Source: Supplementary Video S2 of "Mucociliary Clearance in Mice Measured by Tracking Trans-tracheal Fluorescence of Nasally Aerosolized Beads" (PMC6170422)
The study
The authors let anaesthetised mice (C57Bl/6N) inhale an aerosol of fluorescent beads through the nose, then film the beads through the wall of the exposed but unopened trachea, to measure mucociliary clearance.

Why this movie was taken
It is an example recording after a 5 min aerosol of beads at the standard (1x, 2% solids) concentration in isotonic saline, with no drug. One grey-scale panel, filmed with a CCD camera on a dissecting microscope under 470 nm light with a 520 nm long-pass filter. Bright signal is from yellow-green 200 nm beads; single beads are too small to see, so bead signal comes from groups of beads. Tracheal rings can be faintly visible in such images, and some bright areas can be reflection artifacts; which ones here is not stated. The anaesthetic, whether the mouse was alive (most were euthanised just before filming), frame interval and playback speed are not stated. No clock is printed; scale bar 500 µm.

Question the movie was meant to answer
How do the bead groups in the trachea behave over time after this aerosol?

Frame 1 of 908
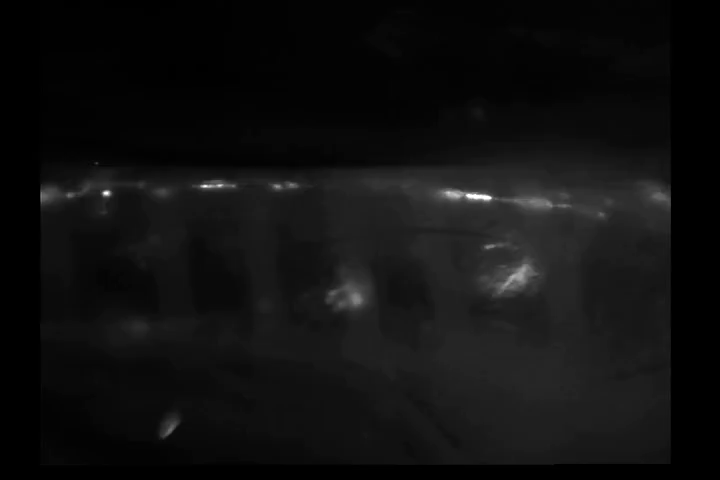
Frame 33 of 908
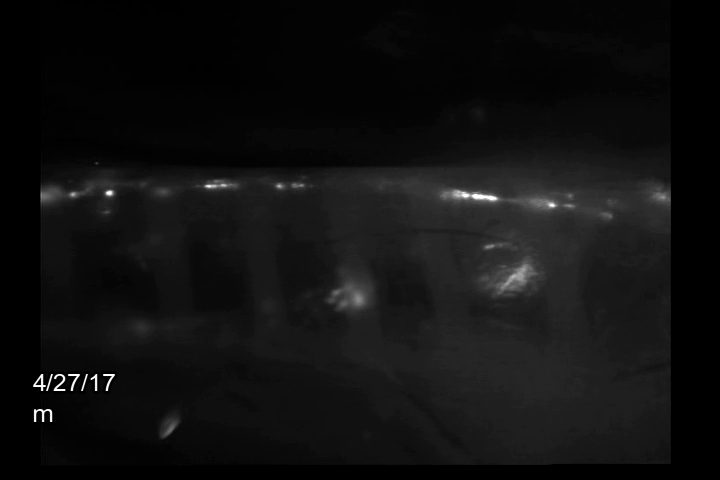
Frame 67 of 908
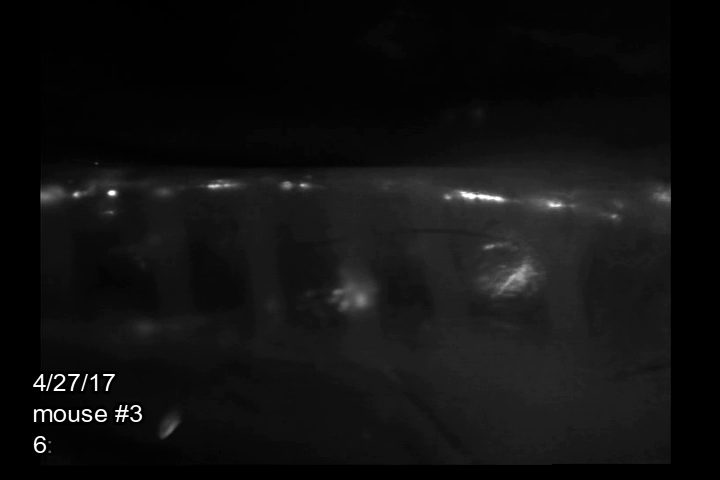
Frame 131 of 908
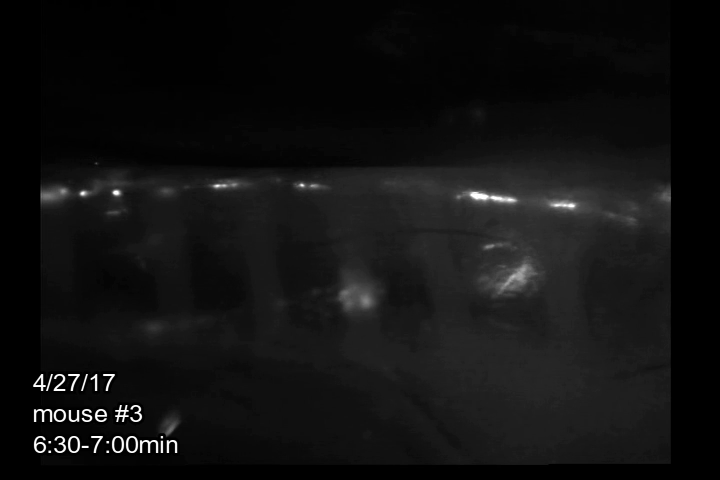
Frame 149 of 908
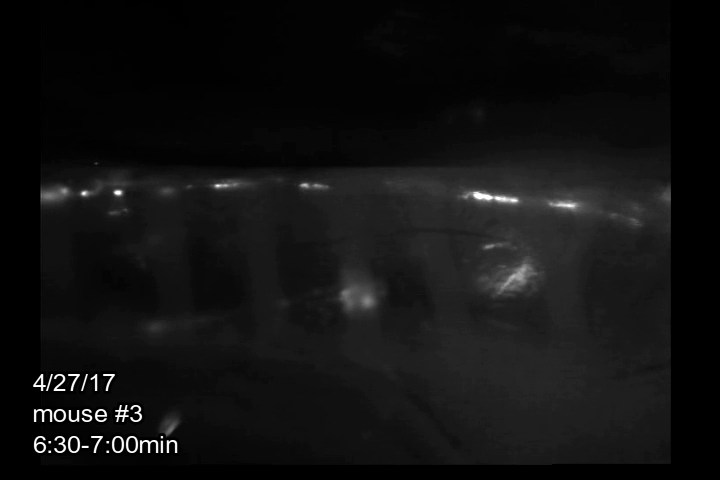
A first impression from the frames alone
The faster lane switches from mid-wall to edge along the trachea. Seen: near the entry end the mid-wall smudge travels about 2 mm/min, while edge label beside it moves only about 0.4–1.4 mm/min. Further along, the mid-wall cluster moves about 1.6 mm/min, while an edge pair at nearly the same axial position (frames 622–751) moves about 3 mm/min. These are rough sheet estimates using the scale bar and assuming real-time playback. A single edge-to-centre speed profile cannot explain a switch, and neither can one global factor such as temperature or bead load. Inference: ciliary density, beat direction, hydration or mucus load may vary in patches of about a millimetre, so one mean speed per mouse would hide this structure.

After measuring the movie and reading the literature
Beads' fastest lane changes along one mouse windpipe
In one mouse windpipe, beads along the upper edge were slower than beads on the opposite side at the entry end of the view, but edge beads further along moved faster than the mid-wall beads beside them.

What could not be tested comes first. The reversal rests on one mouse; the other two movies cannot show or refute it, and no movie measures cilia, hydration or depth.

Within that mouse the reader's order is there. Kymographs show oblique streaks whose slope depends on position. Seed-free slopes, checked against a planted speed and a shuffled null, give edge speeds of 1.29, 1.66, 2.25, 2.97, 2.89 and 3.50 mm/min from left to right, and 2.13, 2.29, 1.77 and 1.61 for the other groups in the first four zones. The order holds in 19 of 24 windows, and in 14 of 16 where both lanes beat the null. The entry half is 8 of 8; the further half is 6 of 8, with one tie and one reversal at x280-325, and just two usable windows at x368-408. Hand-guided traces agree in sign in all four zones, with 2-4 tracks per lane.

Corrections to the reader: the 'mid-wall' smudge near the entry lies at the visible lower margin, not mid-wall, so two changing places on the circumference are being compared. The slowest edge value (0.4 mm/min) was a glow under a ring. Beyond x about 460 there is only a fixed reflection to compare with, so the exit end is unknown.

A correction to myself: no single edge group was seen to speed up. Traced edge groups keep a flat speed within a gap; the rise is between groups in successive gaps. Some edge zones also changed over the 30 s, so the field is not perfectly steady.

Different speeds in different lanes, the weaker claim, appear in 2 of 2 other movies, 2.0- to 4.4-fold, though in S1 the axial overlap is short.

The likely biology is ordinary: mucus on the mouse tracheal wall travels as separate rafts and streams at local rates. The source plots wide scatter within single mice but no positions; its other figures are stills or group means. The same laboratory later reported wall streams at different rates, patchy ciliated cells and a faster posterior membrane (PMC8959816). Those could explain the pattern, but this is inference, and raft adhesion or a change of surface is not excluded.

What remains is a measured example of a known heterogeneity, with one practical point: a 0.5-1 mm timing window, as in the Methods, would read about 1.3 or 3.5 mm/min in this mouse's edge lane depending on where it was placed.

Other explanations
1. Different circumferential surfaces (about 40%; can combine with the main reading): part of the edge stream or lower smudge may run near the faster posterior membrane. For: smudge 2 climbs from y 326 to 304, a stream crosses the wall in S1, posterior membrane faster in opened tracheas. Against: nothing measured; mouse rotation and depth unknown.
2. Raft drag, adhesion or size (about 25% contributor): the mid zones hold only 2-3 tracks each, and mid tracks 5 and 6 slow as they approach a ring (2.34 to 0.60; 1.65 to 1.02). The paper found no effect of raft size. Not excluded.
3. Ring blur or clipping: about 10% for the size, under 5% for the sign. It made the reader's 0.4 value and probably part of the slowing of mid tracks 5 and 6; the gap-only windows keep the order.
4. Tilt or magnification: under 5% for the switch, since lanes share axial position. Not measured directly.
5. Change with time: under 5% as the whole cause. Against my reading, edge x280-325 falls from 3.05 to 1.93 and edge x368-408 rises from 1.12 to 3.37 before 2.57 (the low values there are below null), so the field is not perfectly steady.

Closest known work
Nearest, opened in part: PMC8959816, same laboratory and method. Same: wall beads move as rafts or streams at different rates, often not parallel to the axis; ciliated cells in scattered patches; posterior membrane faster than wall. Differs: no speed-by-position map and no change of order along the trachea in the parts read. What is left as new is only that spatial arrangement, in one mouse. PMC6170422 (source, opened): within-mouse scatter without position. PMC5429620 (opened): single-aggregate speeds, mean about 1.1 mm/min, no map in the passages read. PMC12779159 and PMC8008965: abstracts only.

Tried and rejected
Automated blob linking gave 1,104 tracks, mostly static texture and noise; not used. Structure-tensor slopes were pulled toward zero by static signal; used only as a direction check. Edge ridges 0 and 3 (brief jumps) and 19 (unstable), and several very short ones, add scatter. A strip just below the edge was mostly static at x190-515. A test for single groups speeding up along their own path found none on the edge. Removed from my first draft: the claim that the edge stream itself is seen to accelerate gradually, and a remark on search coverage that had no basis. The literature search was seven queries in one open archive, so absence of a published map is weak evidence.

